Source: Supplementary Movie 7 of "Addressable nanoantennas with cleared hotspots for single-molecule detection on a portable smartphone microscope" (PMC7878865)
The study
The authors build DNA origami structures that hold two 100 nm silver nanoparticles with an open gap (hotspot) between them, meant to amplify dye fluorescence, and test them in a DNA detection assay on a confocal and on a portable smartphone microscope.

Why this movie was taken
It is one of three recordings of the assay in buffer. No cells are present; nanoantennas sit sparsely on a coated coverslip. Each has three capture strands in its hotspot and was incubated with a 34-nt target DNA specific to OXA-48 (a Klebsiella pneumoniae resistance gene) and an imager strand carrying the red dye Alexa Fluor 647. Single greyscale panel: brightness is red fluorescence, excited at 638 nm over about 150 × 200 µm, collected with a low-NA lens (resolution about 1.2 µm) on a phone's monochrome camera, in a photostabilising, oxygen-removing buffer. No clock or scale bar; playback speed is uncertain (smartphone movies of a related sample used 80 ms per frame; recordings of this assay lasted about 3 min).

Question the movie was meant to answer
What signal, if any, does the phone camera record from this assay, and how does it behave under continued illumination?

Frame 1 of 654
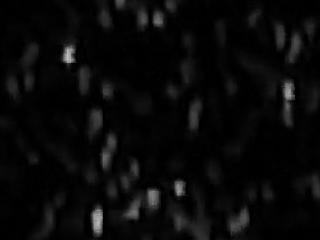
Each nanoantenna is a DNA origami scaffold holding two silver nanoparticles on either side of an open gap, where three capture strands wait. The OXA-48 target DNA should bridge a capture strand and an imager strand in a sandwich, anchoring Alexa Fluor 647 in the hotspot. There the silver pair concentrates the excitation field and can speed the dye's emission, so even one to three dyes may become bright enough for a phone camera. Continued illumination will test this: a few dyes should blink or bleach in discrete steps, whereas a large cluster should fade gradually.

At the start, the surface already carries several dozen separate emitters on a dark background, consistent with target and imager having bound during incubation and with little free dye. A handful far outshine the rest. This spread probably reflects different numbers of bound imagers, gap geometry and dimer orientation relative to the excitation polarisation, though focus and uneven illumination could contribute. The stretched shapes must come from the optics, since an antenna is far smaller than the 1.2 µm resolution. One frame cannot distinguish specific sandwiches from stuck imager, aggregates or silver scattering, nor count the dyes in any spot.

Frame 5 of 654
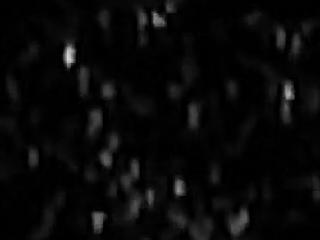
Individual emitters are already switching independently, as expected if only a few Alexa Fluor 647 dyes supply each signal. Near the top edge, one antenna loses most of its light and recovers within these few frames while its close neighbour stays lit. That rules out permanent bleaching for this spot and makes silver scattering or a large dye cluster unlikely; a dye probably entered a reversible dark state, which this buffer should shorten but need not abolish. Unbinding and rebinding would probably be too slow.

Among the lower antennas, one bright emitter drops abruptly to a smaller, dimmer remnant, and another, at the lower left and among the brightest at the start, loses about 40% of its light. Either could have lost one of several dyes, by blinking or bleaching. A faint emitter near the left edge brightens, while the brightest antennas in the upper left and at the right persist, so excitation or focus has not simply failed. Several changes coincide, so video compression may blur their exact timing and step size.

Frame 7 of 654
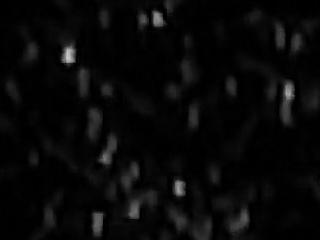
The antennas keep changing independently and in both directions, which fits a few dyes moving in and out of dark states better than bleaching alone. Over these two frames, an emitter near the left edge loses nearly half its light and one in the lower centre fades to a faint blur. Meanwhile a neighbour of that second spot brightens, as do dim emitters at the lower left and upper left. Bleaching can only remove signal, and new imager strands are unlikely to bind at several antennas in so short a time, so the gains probably come from dyes returning to their emitting state.

The brightest antennas hold nearly steady, probably because they carry more dyes or an especially well-enhanced one; their persistence argues against a drop in excitation. The dim changes remain tentative because compression could create or delay them, and the two losses could be blinking or bleaching until recovery is seen.

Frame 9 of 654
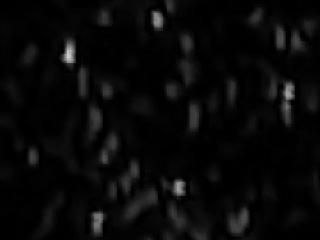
Individual antennas are still switching on and off, and the clearest loss, in the lower centre, is abrupt. There an antenna that was distinctly bright falls to a faint smear within a single frame, while the bright emitter to its right holds steady. A one-step loss of most of the light suggests that a single dye supplied most of that signal, though it could be blinking or bleaching until recovery is or is not seen. At the top edge, the dimmer of two close neighbours, steady until now, goes dark while its partner, the antenna that blinked earlier, stays at full strength. Neighbours at almost the same excitation and focus thus behave independently, which places the cause in each antenna's own dye.

Other antennas gain light, notably one near the left edge and one in the upper centre, probably as dark dyes return. The brightest antennas persist, and the antennas' summed light has slipped only slightly since the start, so any bleaching so far involves few of them. The smear may partly be compression residue, so its remaining light should not be read as a second dye.

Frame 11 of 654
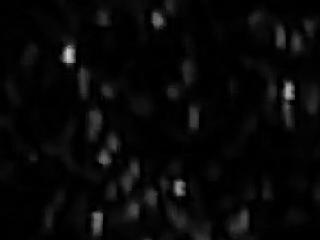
Several dimmer antennas now lose nearly all their light while their neighbours stay lit, the near all-or-none behaviour expected when one dye dominates each signal. One emitter in the upper centre and another right of centre drop almost to background within two frames, while the antenna just below the first stays lit. Each probably lost its main dye to a dark state or to bleaching; only a later recovery would tell these apart.

The emitter near the left edge also fades to a trace. If it is the one that brightened by frame 9, it has cycled on and off, favouring blinking. The brightest antennas persist, and one toward the right edge brightens slightly, so excitation has not failed.

The lower-centre smear of frame 9 now resolves into two separate spots, so it probably held real light from two neighbouring antennas, blurred by compression, which weakens my single-dye reading there.

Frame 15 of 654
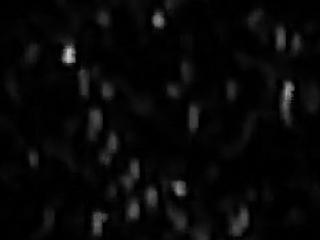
Two antennas that had gone almost dark are emitting again, so blinking, not bleaching, explains their earlier losses. The emitter right of centre, a trace at frame 11, is clearly lit again by frame 15, and the one near the left edge recovers progressively at the same place. Light returning to a fixed spot after so short a gap fits the same Alexa Fluor 647 leaving a dark state better than a new imager strand binding, though binding is not excluded.

Other antennas lose light meanwhile. In a close pair left of centre, the lower, brighter member dims in at least two stages to a faint patch while its partner holds steady; it may have lost more than one dye, though compression could spread a single step over frames. An emitter near the upper right corner also disappears, cause still open. At the right edge, the bright antenna dims as its lower neighbour gains, but their images overlap too much to assign the change. Gains and losses still coexist, but losses lead: the antennas together give roughly a tenth less light than at the start while the steadiest bright ones hold, as expected if some dyes have begun to bleach or to stay dark longer.

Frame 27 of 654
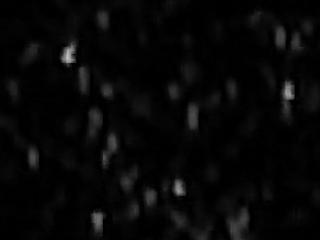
One of the brighter antennas, at the top edge, abruptly loses almost all its light between frames 17 and 19 and stays near background through frame 27. So clean a loss suggests one well-enhanced Alexa Fluor 647 supplied nearly all its signal, so high brightness need not mean several dyes. Bleaching or a longer dark state would both explain it.

Elsewhere, blinking continues. The antenna near the left edge nearly vanishes at frame 21, then returns stepwise and ends brighter than before. The one right of centre fades to almost nothing by frame 23 and is lit again by frame 27; repeated cycles at fixed places favour the same dye leaving and re-entering dark states. The lower member of the pair left of centre also regains its light before dimming again, so its earlier loss was at least partly reversible rather than dyes bleaching, as I had allowed.

The three brightest antennas persist, so excitation holds. The population as a whole is nonetheless losing light, by now about a fifth since the start and not only at the top edge, so the decline comes from individual dyes rather than the lamp.

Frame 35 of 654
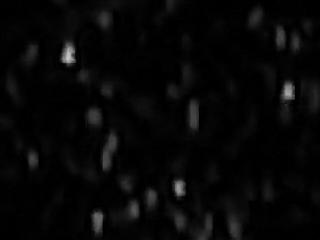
The antennas go on switching independently while their combined light keeps slipping, to roughly three quarters of the starting level. The one right of centre again dims by frame 28, is lit at frame 32 and is nearly dark at frame 35. Its repeated on-off cycle at one place strengthens the case for a single Alexa Fluor 647 entering and leaving a dark state.

New losses come late. The antenna just below the brightest upper-left one, still lit at frame 32, is a faint patch by frame 35, and one of two overlapping emitters at the lower right goes dark in the same interval. Bleaching or blinking could explain either. Meanwhile the lower member of the pair left of centre recovers by frame 28 and stays lit apart from a brief dip, so its dyes were not permanently lost. Emitters at the upper right and bottom edge also gain light by frame 35, probably as dark dyes return.

The brightest antennas hold steady, so neither excitation nor focus has failed and the net loss probably reflects dyes bleaching or resting in longer dark states. Several dimmer spots change together at frame 28, where compression may have set the apparent timing.

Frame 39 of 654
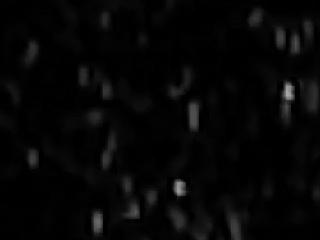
The brightest upper-left antenna, steady until now, loses essentially all its light in a single frame: it is still at full strength at frame 38 and at background at frame 39. So sharp and complete a loss fits one exceptionally well-enhanced Alexa Fluor 647 bleaching or entering a dark state, and it weakens my suggestion that the steadiest antennas carry more dyes. Detachment of the imager or antenna cannot be excluded. Silver scattering cannot have supplied much of this signal if the antenna is still there, since scattering would remain after the dye went dark.

The antenna just below it, faint at frame 35, is lit again at frame 36 and stays lit, so its earlier loss was blinking. The one right of centre flashes on at frame 36 and is nearly dark by frame 39, continuing its cycle. The other very bright antennas persist, so excitation holds.

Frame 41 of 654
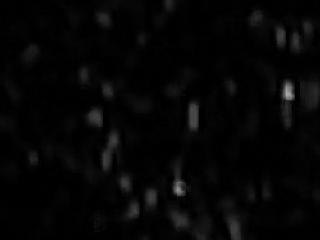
Another of the brighter antennas, at the lower left, loses its light in a single frame, from full strength at frame 39 to background at frame 40, and is still dark at frame 41. Such a sharp, complete drop, like the upper-left one at frame 39, fits one well-enhanced Alexa Fluor 647 supplying nearly all the signal. Bleaching, a dark state and detachment all remain open.

The very bright lower-centre antenna dims only partly by frame 40. It may carry more than one dye, or its single dye may have spent part of the exposure dark, but compression residue makes the size of the drop uncertain.

The antenna right of centre is lit again at frame 41, extending its blinking cycle, and one left of centre brightens by frame 40 as several lower neighbours gain more modestly, probably from dyes leaving dark states. Two near the left side dim meanwhile. The brightest right-hand antenna holds, so excitation has not failed.

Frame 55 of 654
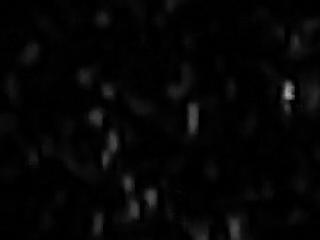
The very bright lower-centre antenna has now lost essentially all its light. It recovers from its dip by frame 43, holds through frame 53 and is at background by frame 55, with no intermediate level seen. One strongly enhanced Alexa Fluor 647 explains this best, so the dip at frames 40 to 41 was reversible and probably a brief dark excursion (or compression) rather than one of several dyes being lost. Bleaching, a longer dark state or detachment could have ended the signal. The weaker antenna just below vanishes in the same interval, so compression may have aligned their timing.

At the lower left, light returns by frame 55 at the site that went dark at frame 40. If this is the same antenna, even a clean, single-frame drop can be a long dark state, so abruptness alone cannot identify bleaching.

In the upper-right group, two antennas go dark by frames 48 and 53, cause open. The brightest right-hand antenna and the central one persist, so excitation holds.

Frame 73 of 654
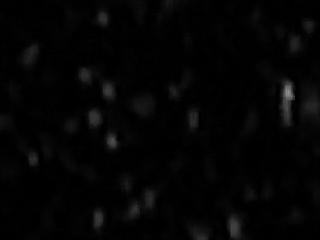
Reversible blinking still dominates, but some antennas now stay dark for longer. The lower member of the pair left of centre fades by frame 58, briefly recovers, is gone by frame 61 and remains dark through frame 73, while its partner dims and recovers. That antenna has recovered before, so this could be another long dark state or final bleaching of its Alexa Fluor 647. The frequent blinker right of centre also falls silent after about frame 59.

The lower-left antenna near the bottom edge, which relit at frame 55, vanishes by frame 58 and flashes on again near frames 69 and 73, and an upper-right emitter dims and returns. Recovery in place after such gaps favours the same dye over imager exchange.

The steady emitter just right of centre loses roughly half its light between frames 71 and 73. The remaining image is shorter and centred lower, as if two antennas too close to resolve had shared it and the upper one went dark, so the remainder is probably a neighbouring antenna rather than a second dye in the same hotspot. Beside the brightest right-hand antenna, its lower neighbour gains light by frame 70, so excitation has not failed. No comparably bright emitter reappears in the upper left or lower centre, which makes permanent loss there more plausible without proving bleaching.

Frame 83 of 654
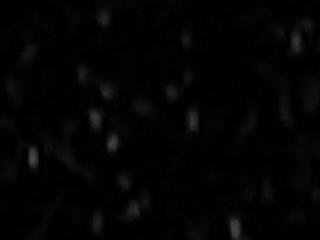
The brightest right-hand antenna, the last of the very bright emitters, has gone dark. It holds near full strength through frame 81 and is at background by frame 83, again with no intermediate level seen, so one strongly enhanced Alexa Fluor 647 probably supplied nearly all its light. Its lower neighbour, fading unevenly since frame 73, leaves only a faint streak.

The outstanding emitters have thus dropped out one by one while dimmer antennas keep blinking. The intense hotspot field probably makes the best-enhanced dyes absorb more often and bleach sooner, though a long dark state or detachment remains possible here.

Excitation has not failed: the emitter near the left edge nearly vanishes at frame 76 and ends brighter than before, and an upper-right antenna also gains. The antenna just right of centre, left at about half its former light by frame 73, now fluctuates around that lower level without regaining the original, so the loss there has lasted while the remaining antenna blinks. One of two neighbours in the lower centre goes dark by frame 80, cause open.

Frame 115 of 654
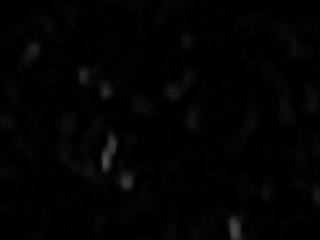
The population goes on losing light, from about a third to under a quarter of its starting total, probably because Alexa Fluor 647 dyes are bleaching one by one, although some antennas still recover. The often-blinking antenna near the left edge is bright through frame 107 and dark from 109 to 115. The one above and left of the central-left pair weakens by frame 94 and is gone by 97, a lower-centre antenna is gone by 105, and the one at the top edge disappears between 109 and 111. An upper-right antenna flickers and is at a trace at frame 115. Long dark states or detachment could explain any single loss.

Against this trend, light appears at frame 97 just below a persistent emitter left of centre and stays on, fluctuating, through 115. Its position matches the pair's lower member, dark since frame 61, so that loss was probably a very long dark state rather than bleaching; a newly bound imager on the same antenna is the alternative. The antenna below it also ends brighter, and the bottom-edge antenna holds, so neither excitation nor focus has failed across the field.

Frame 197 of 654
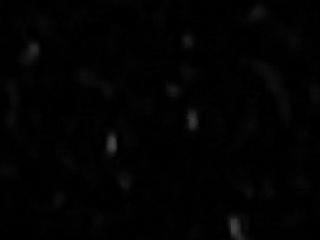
The antennas are settling into a sparse, dimmer population, as expected if most Alexa Fluor 647 dyes have bleached and a few survivors still cycle through dark states. Four emitters dominate by frame 197: the upper member of the pair left of centre, the one just right of centre, and those at the bottom edge and upper left. The pair's lower member, relit at frame 97, is dark at frame 129 and afterwards shows only a faint, fluctuating tail, so its return was temporary. Two upper-left neighbours fade unevenly to weak patches, and the right-edge emitter is reduced to occasional weak flickers; bleaching, long dark states or detachment could explain each.

The antenna just right of centre, the one that kept about half its light after frame 73, brightens by frame 117, weakens around frames 165 to 187 and then partly recovers, while the pair's upper member dims and regains its light. The antenna below the pair flares near frame 185 and one in the upper centre near 195, while two toward the lower right edge flash only around frames 125 to 129. These gains argue against failing excitation. Survivors probably experience moderate enhancement and spend their photon budget more slowly.

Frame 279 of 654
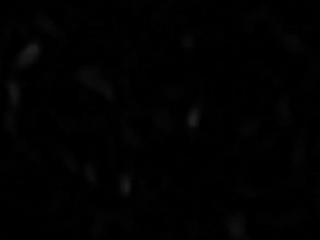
Alexa Fluor 647 dyes keep dropping out, and two of the four dominant survivors now fail. The upper member of the pair left of centre, among the steadiest antennas so far, is faint at frame 211, gone by 213 and still dark at 279, leaving the whole pair silent. The bottom-edge antenna holds through frame 235, then drops at 237 and flickers at the same place with less than half its light, briefly recovering near frame 241. Bleaching is the likeliest cause of the first loss, though a long dark state or detachment remains possible; the second is partial, as if one of several dyes was lost or a single dye now blinks within exposures.

Blinking continues in the remainder. The antenna just right of centre sinks to a trace near frame 225, is fully lit at 227, then dims unevenly and partly recovers. One in the upper centre flickers strongly through frame 251 and is gone by 253, and the lower neighbour of the former brightest right-hand antenna lights up mainly around frame 237, from a returning dye or perhaps a newly bound imager. These gains argue against failing excitation alone, although slight defocus could add to the general dimming. The upper-left antenna persists.

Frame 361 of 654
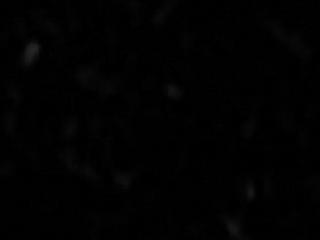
A few surviving Alexa Fluor 647 dyes still cycle on and off as the population thins further. The antenna just right of centre, which has blinked since its light halved at frame 73, is lit through about frame 329, then dark from 333 to 361. It has come back many times, so this could be bleaching or just its longest dark state so far. The antenna in the lower left of centre drops to a weak patch right after frame 279 and flashes above it only briefly, near frames 309 and 357, and the left-edge one fades unevenly to a trace.

Just above centre, the antenna that was barely a trace at frame 279 is lit again by 281 and keeps flickering, brightest around 347; it was lit at 277 too, so that gap was a brief blink rather than a long dark state. The bottom-edge antenna also keeps flickering, clearly lit at frames 329 and 337. One at the lower right is clearly lit only at 361, from a dye returning from a long dark state or possibly a new imager. The upper-left antenna also persists, so excitation has not failed.

Several sites dim together at frame 293 and brighten at 306, so compression or a focus shift probably shaped those changes.

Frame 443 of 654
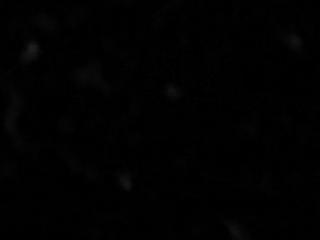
Only a few Alexa Fluor 647 dyes are still emitting, and they keep moving between bright and dark states. The upper-left antenna flickers about twofold around a level that shows no clear decline, so its dimming at frame 429 is a fluctuation rather than the start of a loss. The one just above centre dims at frame 375, recovers by 388, and stays lit with varying strength. The lower-left-of-centre antenna remains a weak patch that brightens only for a frame or two at a time, for example near 381 and 403, as if its dye spends most of each exposure dark.

Two sites light up late: a close neighbour of the central emitter, seen only at frame 429, and an upper-right site lit at 431 and 443. Both are probably dyes leaving long dark states, though new imager binding is possible. The lower-right antenna lit at frame 361 is already gone by 363. No signal returns just right of centre, making bleaching there more plausible. The steady upper-left level argues against failing excitation, but compression at this low signal obscures smaller steps.

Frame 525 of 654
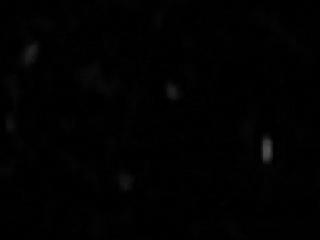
A strongly enhanced dye has switched on very late: a right-hand antenna, silent through frame 503, lights abruptly by 505 and is still the brightest emitter in the field at 525, with strongly varying intensity. This site has given no signal in any earlier part of the movie, and it lies well below the very bright right-hand antenna lost at frame 83, so it is a different antenna. An imager, bare or target-bound, may just have attached there; alternatively, an Alexa Fluor 647 that was dark from the start, and so spared bleaching, has returned. Such brightness shows that excitation and focus still suffice there, so dye loss probably explains most of the population's dimming.

Blinking continues elsewhere. The central antenna nearly vanishes at frame 457, is back at 459 and peaks near 498; its close neighbour lights again only around 484, which favours a recurring dark-state cycle. The lower-left-of-centre antenna, weak until about frame 460, climbs and from 475 onward averages roughly twice its earlier light, so its dye now spends more time emitting. The bottom-edge signal fades to a trace and the upper-right one shows only another brief flash, while the upper-left antenna persists.

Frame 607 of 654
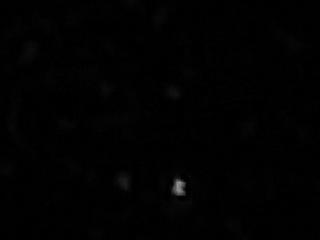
A second strongly enhanced emitter switches on late: a lower-centre antenna, silent at frame 539, begins to show at 541, outshines everything by 543 and stays bright through 607. It sits exactly where the very bright lower-centre antenna was lost by frame 55 and shines at about 90% of the old level. An Alexa Fluor 647 returning from a dark state that protected it for nearly 490 frames fits this well; in a companion recording of Alexa Fluor 647 in the hotspot, one emitter likewise returned in place after about 700 dark frames. A fresh imager caught in the same hotspot is the alternative. Either way, the loss at frame 55 was not the antenna detaching, and my inference there of permanent loss is weakened.

The right-hand antenna that lit up by frame 505 nearly vanishes at 541, then returns brighter than before around frames 545 to 551, dims at 555 and is dark from 557 onward. Its short bright period fits fast bleaching in an intense hotspot, but another dark state or detachment remains possible.

The lower-left-of-centre and central antennas keep flickering, and the upper-left antenna is weaker by 607. The relit emitter's near-original brightness shows that excitation and focus there have hardly changed, so the population's decline lies in the dyes.

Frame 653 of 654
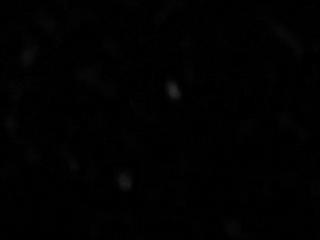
The strongly enhanced lower-centre emitter has gone dark again: it is still bright at frame 651 and at background at 653, with no intermediate level seen. One Alexa Fluor 647 probably supplied nearly all that light, then bleached or entered another dark state, though detachment remains possible and the movie ends too soon to tell. Its earlier return shows that even such a clean loss need not be final.

The upper-left antenna, flickering at a fairly steady level for most of the movie, falls to a weak patch from about frame 629 and does not recover, so one of the last long-lived survivors has lost its dye or entered a longer dark state. The central antenna flickers and is bright at 653, so its weakening at frame 607 was reversible. A left-edge site lights up clearly only at frame 615, probably a brief return from a dark state. The lower-left-of-centre antenna persists with fluctuations. The central signal argues against excitation failing.

Overall, the phone camera recorded individual antennas blinking and dropping out, mostly as expected for one or a few enhanced dyes each. Without a no-target control, this movie cannot show that every signal reports OXA-48 DNA.

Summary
Each nanoantenna holds two silver nanoparticles around a gap with three capture strands. OXA-48 target DNA should bridge a capture strand to an imager, placing Alexa Fluor 647 where the silver pair concentrates the excitation field. The movie starts after binding, with several dozen emitters at frame 1. Antennas blink independently from the first frames, and signals that return in place by frame 15 show that many early losses were reversible. Net loss nevertheless starts early: the antennas' summed light is down about a fifth by frame 27 and about half by frame 55.

The brightest antennas drop out in the upper left at frame 39, lower left at 40, lower centre by 55 and right by 83. The population is at about a quarter of its starting light by frame 115 and a tenth by 279, most likely through dye-by-dye bleaching. Strong emitters appear late, at frames 505 and 543, the second at the lower-centre site lost by frame 55. Both are dark by the end. At frame 653 two antennas remain clear, alongside weak patches. The whole movie would span about 52 s at 80 ms per frame, or about 3 min if it covers a full recording, so only frame numbers are reliable.

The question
The movie answers the question partly. It shows clearly that the phone camera records separate fluorescent emitters that blink and progressively disappear under illumination (frames 1, 15, 55, 279 and 653). Near-complete drops with no intermediate level seen (frames 38–40, 53–55, 81–83 and 651–653) fit signals dominated by one enhanced dye. The brightest antennas held steady during the early decline, and the lower-centre one returned at about 90% of its old brightness, so failing excitation or focus did not cause it.

The movie does not show that each signal reports OXA-48 DNA, because it has no target-free control; in a later version of this assay, some imager bound without target (PMC12510279). Compression also prevents dye counting and firm separation of bleaching, long dark states and detachment.

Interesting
First, the brightest antennas go dark early, while moderate ones, such as the lower-left-of-centre antenna, still emit at frame 653. Stronger hotspot fields may make dyes use up their photons sooner. My confidence is low: one of the brightest came back, and across antennas the link between brightness and survival changes sign with the detection threshold. Brightness against survival time could be measured in raw data at several laser powers.

Second, the two late emitters differ. The lower-centre one returns to its old place and nearly its old brightness after almost 490 dark frames, and a companion recording of Alexa Fluor 647 in the hotspot shows a similar return after about 700, so a long protective dark state is likelier there. The right-hand one lights a site never seen before, where a newly bound imager is at least as plausible. Washing out free imager, adding one of another colour, or changing the redox buffer would separate them.

Third, many antennas seem dominated by one dye despite three capture strands. Binding may be incomplete, or other dyes may be dark, already bleached or poorly enhanced. Unresolved neighbours also matter: the half-loss just right of centre at frame 73 is better explained by one of two close antennas going dark. My confidence is low to moderate. Step counting in uncompressed data, target and imager titration, and separately labelled capture strands would test occupancy.

